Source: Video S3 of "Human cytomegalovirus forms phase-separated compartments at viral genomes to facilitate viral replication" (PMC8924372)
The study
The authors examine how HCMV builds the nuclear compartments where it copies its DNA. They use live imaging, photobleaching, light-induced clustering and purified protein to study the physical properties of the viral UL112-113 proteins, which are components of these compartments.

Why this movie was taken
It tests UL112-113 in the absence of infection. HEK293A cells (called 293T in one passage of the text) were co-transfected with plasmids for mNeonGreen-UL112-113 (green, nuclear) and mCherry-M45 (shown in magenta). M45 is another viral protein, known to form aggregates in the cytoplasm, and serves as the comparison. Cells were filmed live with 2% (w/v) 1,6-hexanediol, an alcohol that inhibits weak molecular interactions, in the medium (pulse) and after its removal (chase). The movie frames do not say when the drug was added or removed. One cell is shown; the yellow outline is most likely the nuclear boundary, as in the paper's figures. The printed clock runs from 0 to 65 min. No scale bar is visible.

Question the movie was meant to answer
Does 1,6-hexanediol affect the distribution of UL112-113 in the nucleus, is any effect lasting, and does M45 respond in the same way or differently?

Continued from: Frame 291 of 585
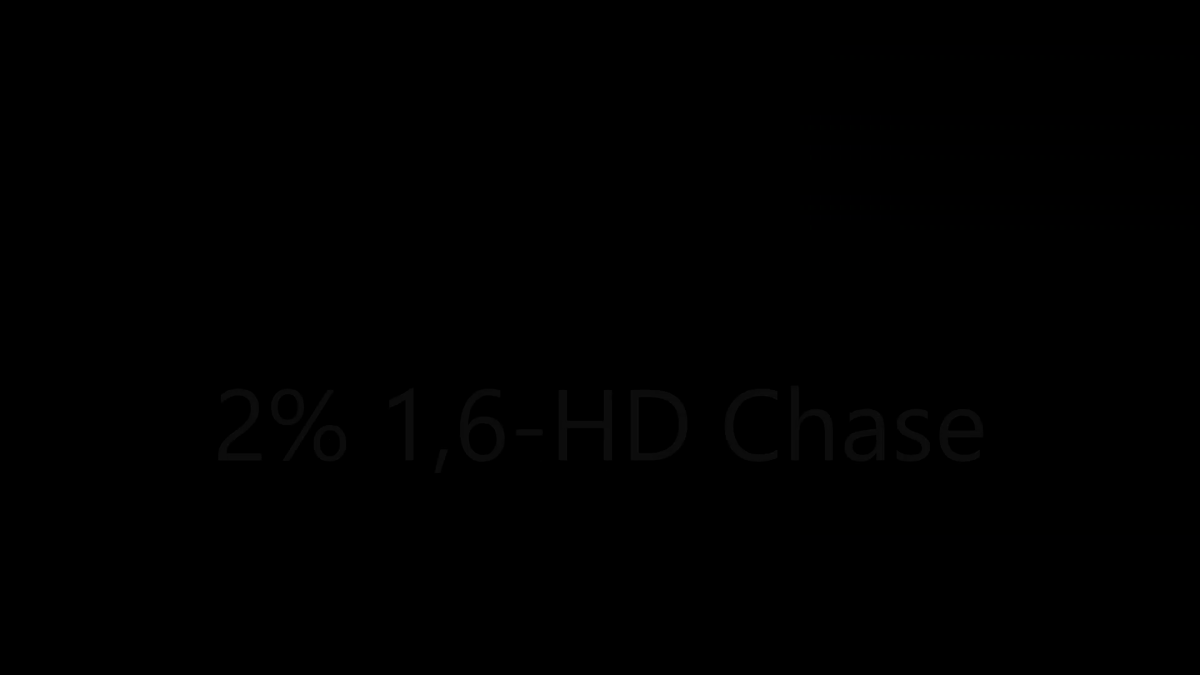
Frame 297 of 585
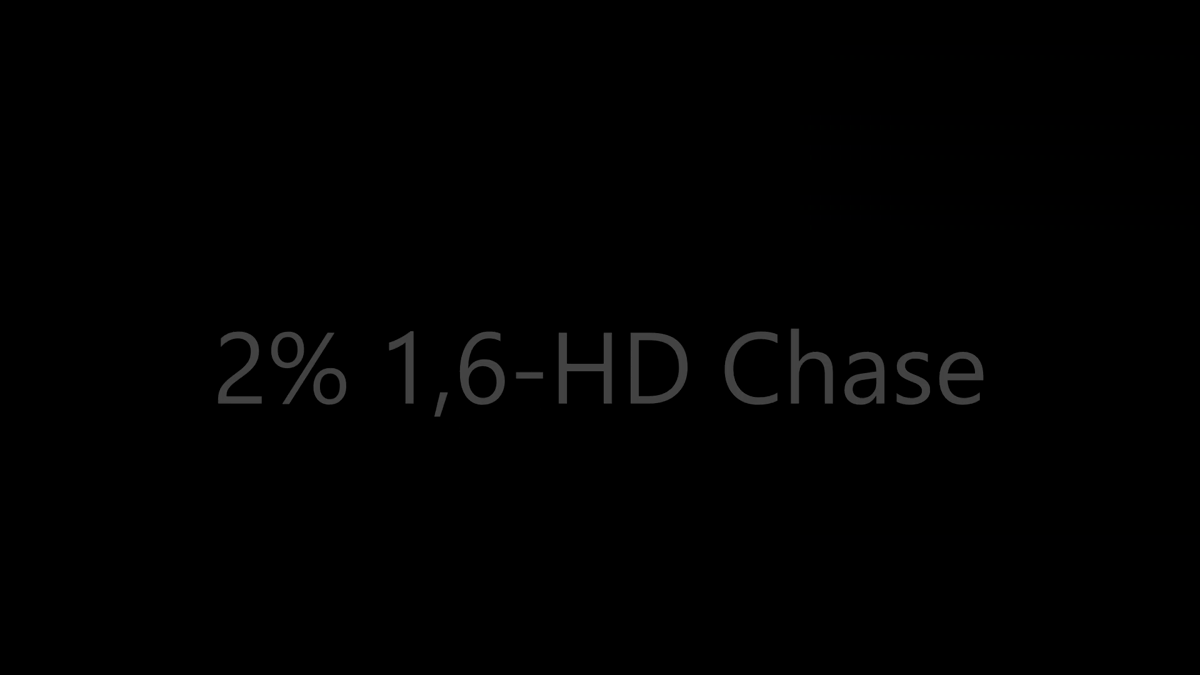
Neither UL112-113 nor M45 can be followed here, because the chase title is still the only thing on screen. The interval therefore gives no evidence of recovery, and the last observed state stands: UL112-113 mostly dispersed with a few small foci, and M45 still aggregated.

The title also does not say how long the medium exchange took. Hexanediol is a small molecule that should leave cells quickly, and in other systems sensitive condensates can re-form within minutes of washout. UL112-113 could therefore already be partly recondensed in the first chase image, so bodies seen there would not necessarily mean that the pulse had failed to dissolve them. The chase may also show a different cell or focal plane, so the nuclear shape and the M45 aggregate should be matched before any difference is read as reassembly.

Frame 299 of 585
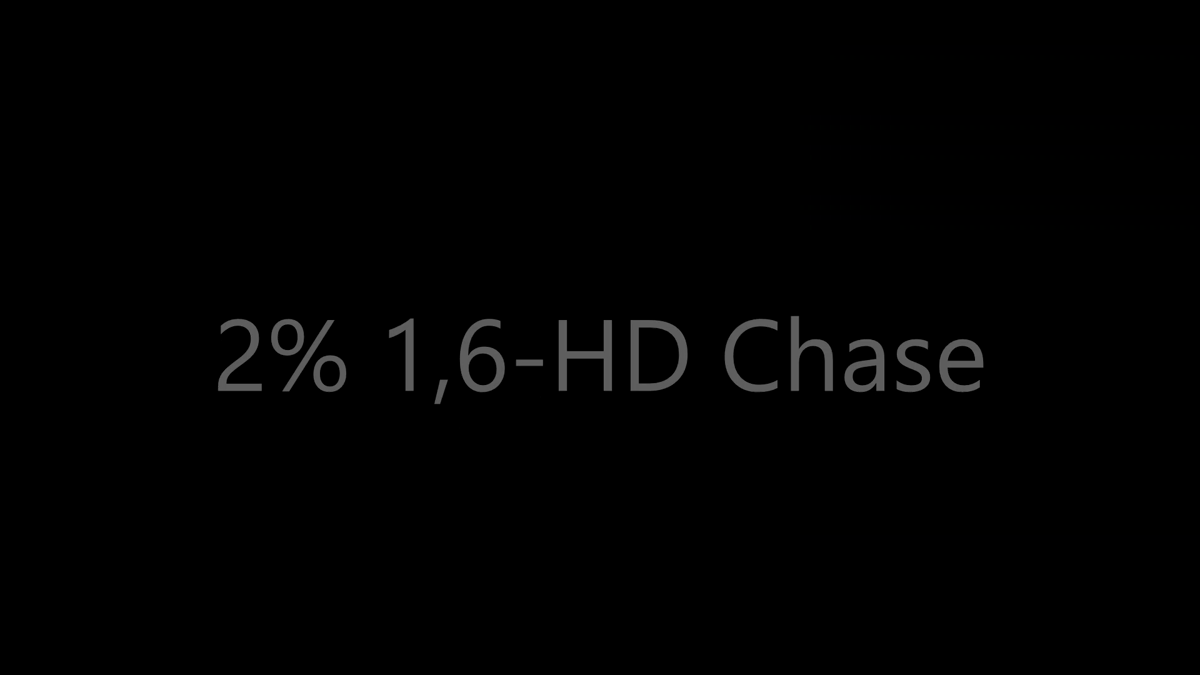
Neither UL112-113 nor M45 is visible during this interval, because only the chase title is on screen. It therefore adds no evidence about recovery: UL112-113 was last seen mostly dispersed in the nucleoplasm with a few small foci, while M45 was still aggregated in the cytoplasm.

One further caution applies to the chase. The transfected cell probably keeps making UL112-113 from its plasmid, so bodies that return after washout could contain newly made protein as well as molecules released during the pulse. Rapid regathering, with the pool dimming as the bodies grow, would favour reuse of the released protein, whereas slow growth with a steady or brightening pool would leave new synthesis as a real alternative.

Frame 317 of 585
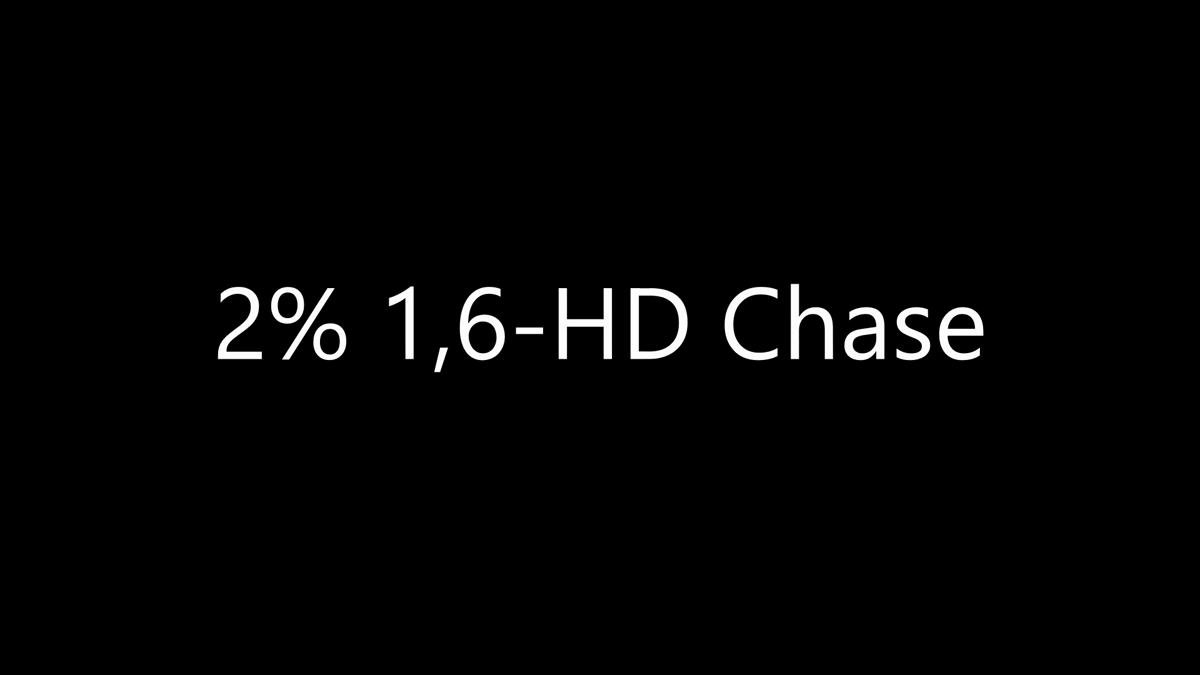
UL112-113 and M45 remain out of view behind the chase title, so this interval says nothing about whether the nuclear condensates re-form. The last evidence is still UL112-113 mostly dispersed in the nucleoplasm with a few small foci, beside a persistent cytoplasmic M45 aggregate.

When the cell returns, the places where UL112-113 gathers may be informative. Regrowth on the surviving foci would suggest that they act as seeds, whereas bodies at new sites would suggest fresh nucleation from a supersaturated pool, provided that nuclear movement can be ruled out. M45 remains the useful comparison: if its aggregate looks much the same while UL112-113 regathers, a simple focus change becomes a less likely explanation.

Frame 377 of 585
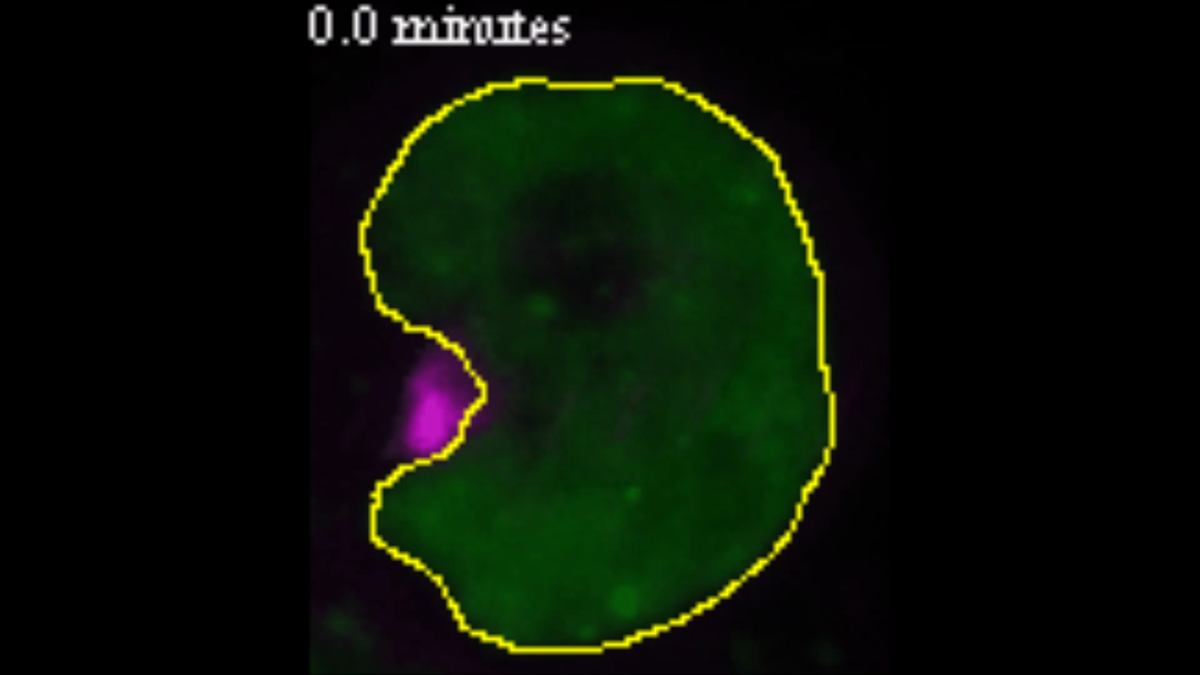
UL112-113 enters the chase still dissolved in the nucleoplasm, so its large condensates have not re-formed by the restarted clock's 0 min. This is evidently the same cell: the nucleus curls around M45, the pool still avoids the dark, probably nucleolar zone, and small foci lie beside that zone, in the lower lobe and near the nuclear edge, almost exactly where they were at the end of the pulse. My concern that recondensation might already be under way in the first chase image is therefore not supported.

M45 keeps a bright, dense core with a dimmer upper part, so its aggregate has outlasted the exposure that dispersed most UL112-113. This fits stronger contacts within M45, though the two proteins also occupy different compartments.

The nucleus keeps a substantial, contained UL112-113 pool, so material for reassembly remains. The cell has changed less since the last pulse image than it usually did in 5 minutes, so probably only minutes separate the two and the drug may have barely left. This is the baseline for recovery rather than evidence against it.

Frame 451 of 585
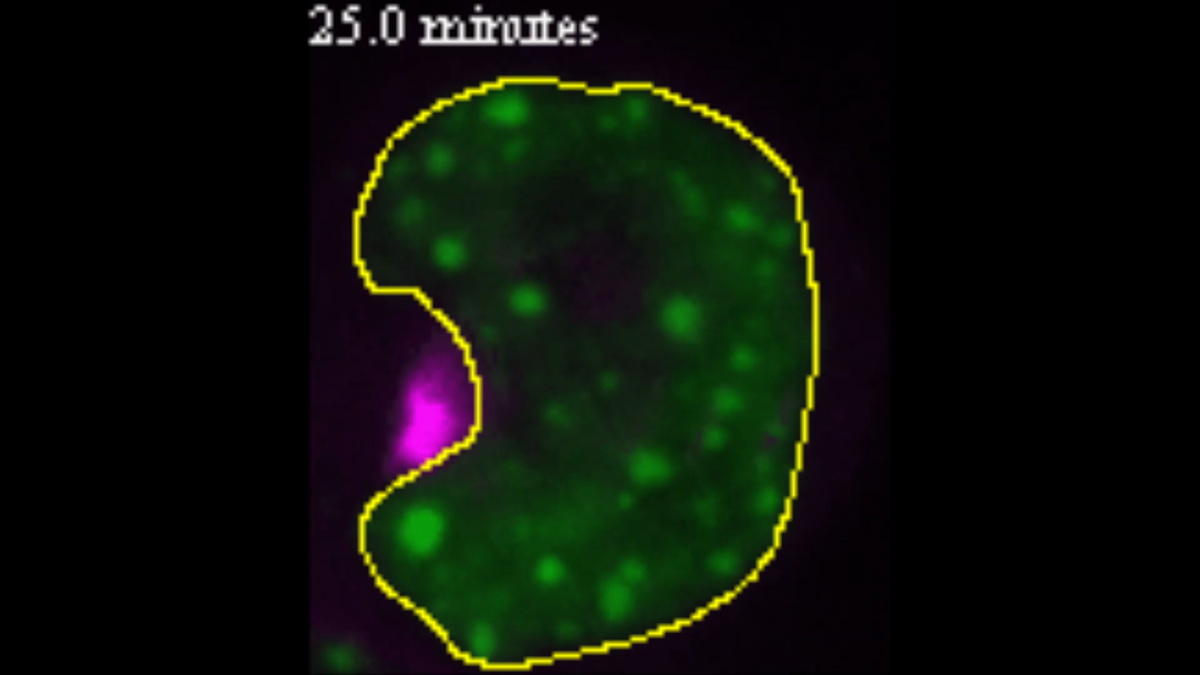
UL112-113 is recondensing from the nucleoplasm, so hexanediol's effect on it is largely reversible. Weak, rounded bodies emerge by 5 to 10 min, then condensed signal roughly quadruples by 15 min as many more appear, and growth then slows. The pool dims by about a tenth as the bodies brighten, as expected if released molecules regather; new synthesis may contribute, but a focus change or synthesis alone would not readily explain this exchange. The possibility of lasting damage that prevents reassembly now looks unlikely.

The focus beside the dark, probably nucleolar zone and the one near the nuclear edge grow, so residual foci may act as seeds. Yet a large body arises near the indentation where none was evident, suggesting fresh nucleation, while the tiny focus in the lower lobe stays small. An elongated cluster there at 20 min is replaced by a rounder body at 25 min, possibly through coalescence.

M45 brightens and widens early, but the faint background in its channel rises in the same step, even away from the cell's aggregate, so part of this is probably a change in medium or imaging rather than new M45. It remains one irregular aggregate throughout, without the dissolution and reassembly seen for UL112-113.

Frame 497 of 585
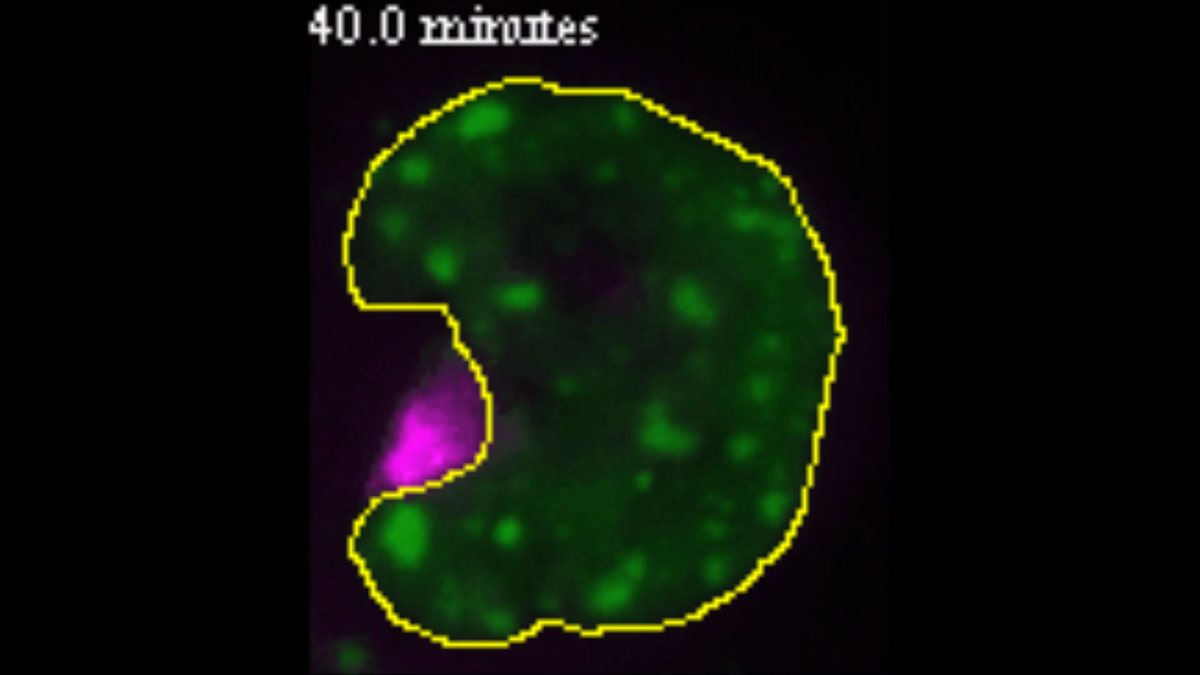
UL112-113 has largely finished the fast phase of reassembly and is now holding and reshaping the condensates it re-formed. Most bodies can be matched from 25 to 40 min with little growth, and the nucleoplasm dims only slightly. This fits a protein nearing a new balance between condensates and pool, with the excess already taken up.

A touching pair in the lower lobe separates slightly at 30 min, then comes together as one elongated body that still has a knob at 40 min. This is probably contact or incomplete fusion, because it has not relaxed into a sphere; overlap in depth is possible. The large body by the indentation turns from round to oval, and another in the nuclear interior becomes angular. Viscous condensates deformed by the moving nucleus could do this, as could tilting, so not every body behaves like a freely rounding droplet.

M45 spreads somewhat as the indentation changes, but keeps its dense, irregular core, again without a dissolution-and-reassembly cycle.

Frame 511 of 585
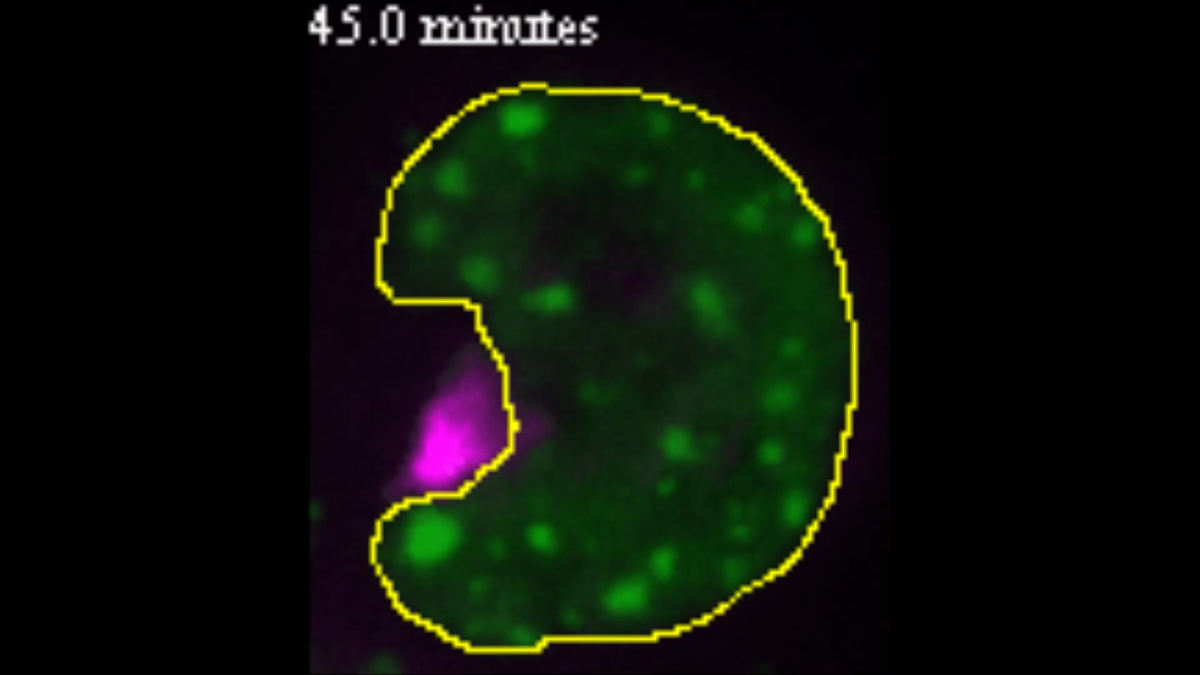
UL112-113 keeps its re-formed condensates at a near-steady level while their shapes and contacts keep changing. Nearly every body can be matched to 40 min, and the nucleoplasmic pool stays about as bright, so there is little net assembly.

The large body by the indentation returns from oval to nearly round, and the angular interior body becomes smaller and more compact. Both fit soft material relaxing as the nucleus itself takes a smoother outline, although the interior body may have lost part of its profile through tilting. The elongated body in the lower lobe now resolves into two separate bodies, so the contact I described at 40 min was not progressing to fusion; it was probably a transient touch or overlap in depth. Fusion has therefore not been clearly shown here.

M45 keeps its dense, irregular core. A faint part extends across the nuclear outline, more likely aggregate lying above or below the nucleus than M45 entering it.

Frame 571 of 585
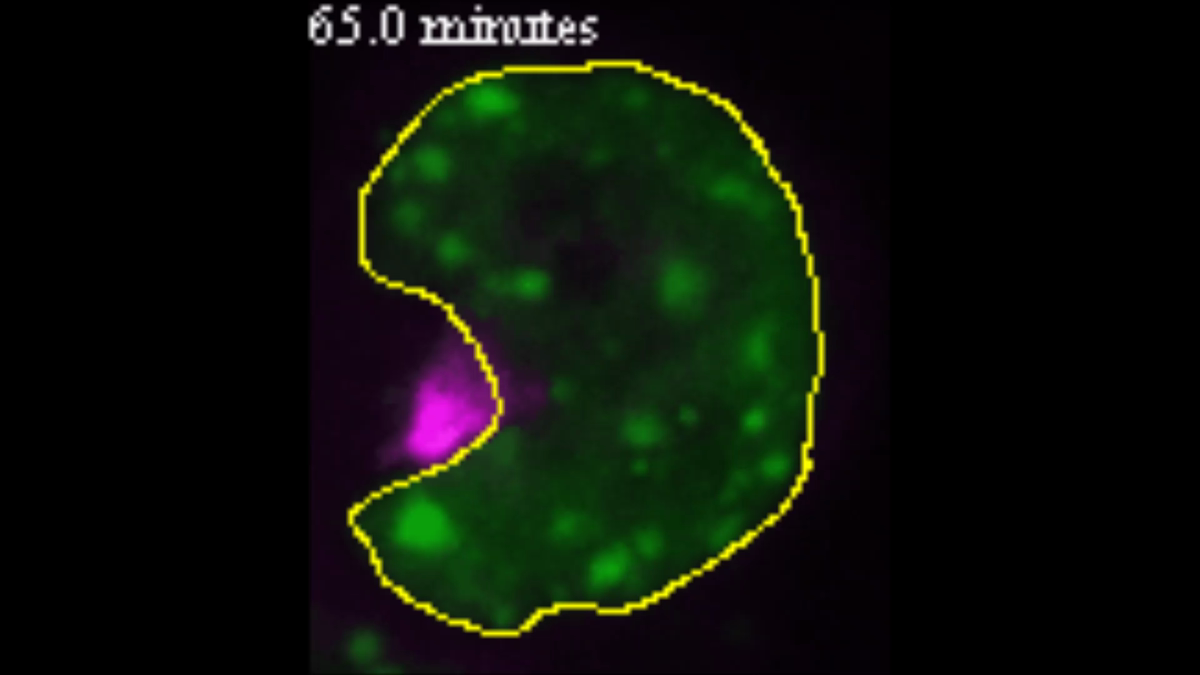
UL112-113 keeps its re-formed condensates through the end of the chase, so recovery has settled into a plateau. Most larger bodies can be followed from 45 to 65 min, and both the pool and the total condensed signal change little. The largest body nevertheless widens by about a tenth in area, mostly by 50 to 55 min. Meanwhile the compact lower-lobe body inward of it spreads and fades, and some foci along the far edge blur or weaken. Slow transfer from smaller bodies to a larger one could do this, but depth shifts are at least as likely, and the number of foci does not clearly fall.

The largest body is round at 55 min but angular by 65 min, as the nearby nuclear tip becomes pointed. Nuclear deformation or tilting could cause this, so its earlier rounding was not simply lasting relaxation into a sphere. The neighbouring lower-lobe pair still shows no completed fusion.

M45 keeps its dense, irregular core. Overall, hexanediol's effect on UL112-113 appears largely reversible, although its bodies did not regain their original arrangement, whereas M45 resists. This supports weak contacts in UL112-113 assembly but does not alone prove a liquid state.

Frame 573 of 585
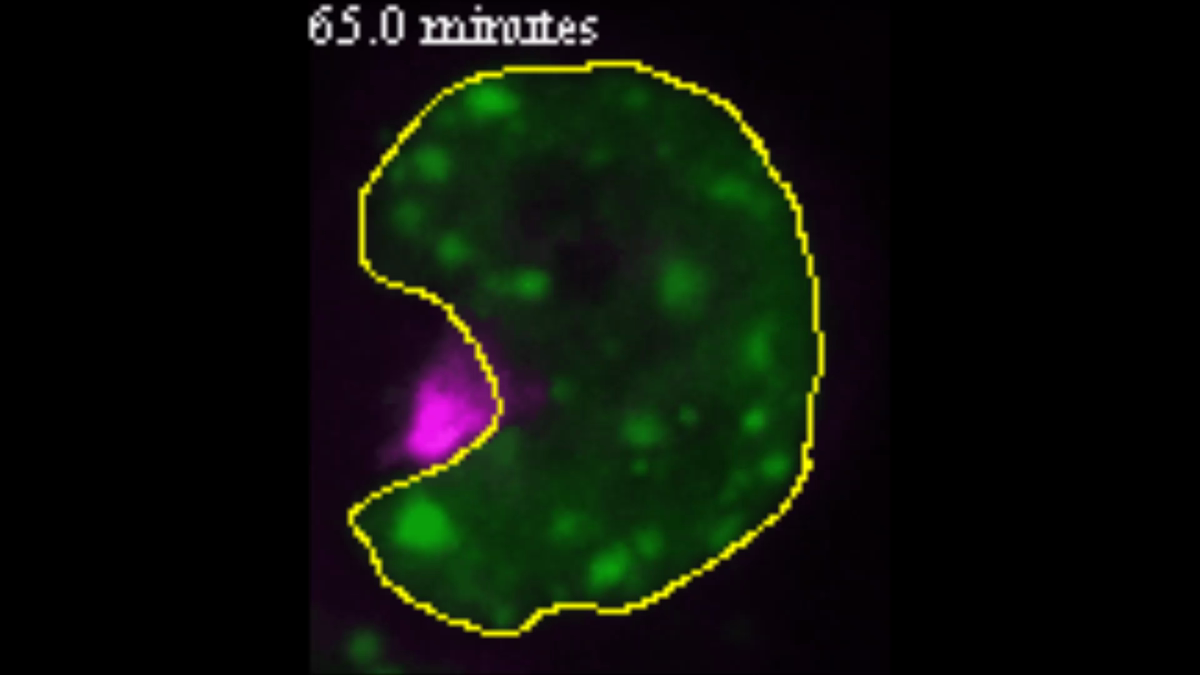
UL112-113 and M45 are unchanged here because the clock stays at 65 min and the same image is being held, so no biological time has passed. The stillness therefore does not extend the recovery plateau or show that the condensates have become static; the angular largest body, for example, gets no further time to round up.

The endpoint remains UL112-113 gathered into many nuclear bodies above a dim nucleoplasmic pool, with M45 as one dense, irregular aggregate in the indentation. For UL112-113, this supports an assembly that can be rebuilt after hexanediol without other HCMV proteins or viral DNA. It rests on one cell, however, and hexanediol is known from other work to affect chromatin and enzymes too, so indirect effects on the condensates cannot be excluded.

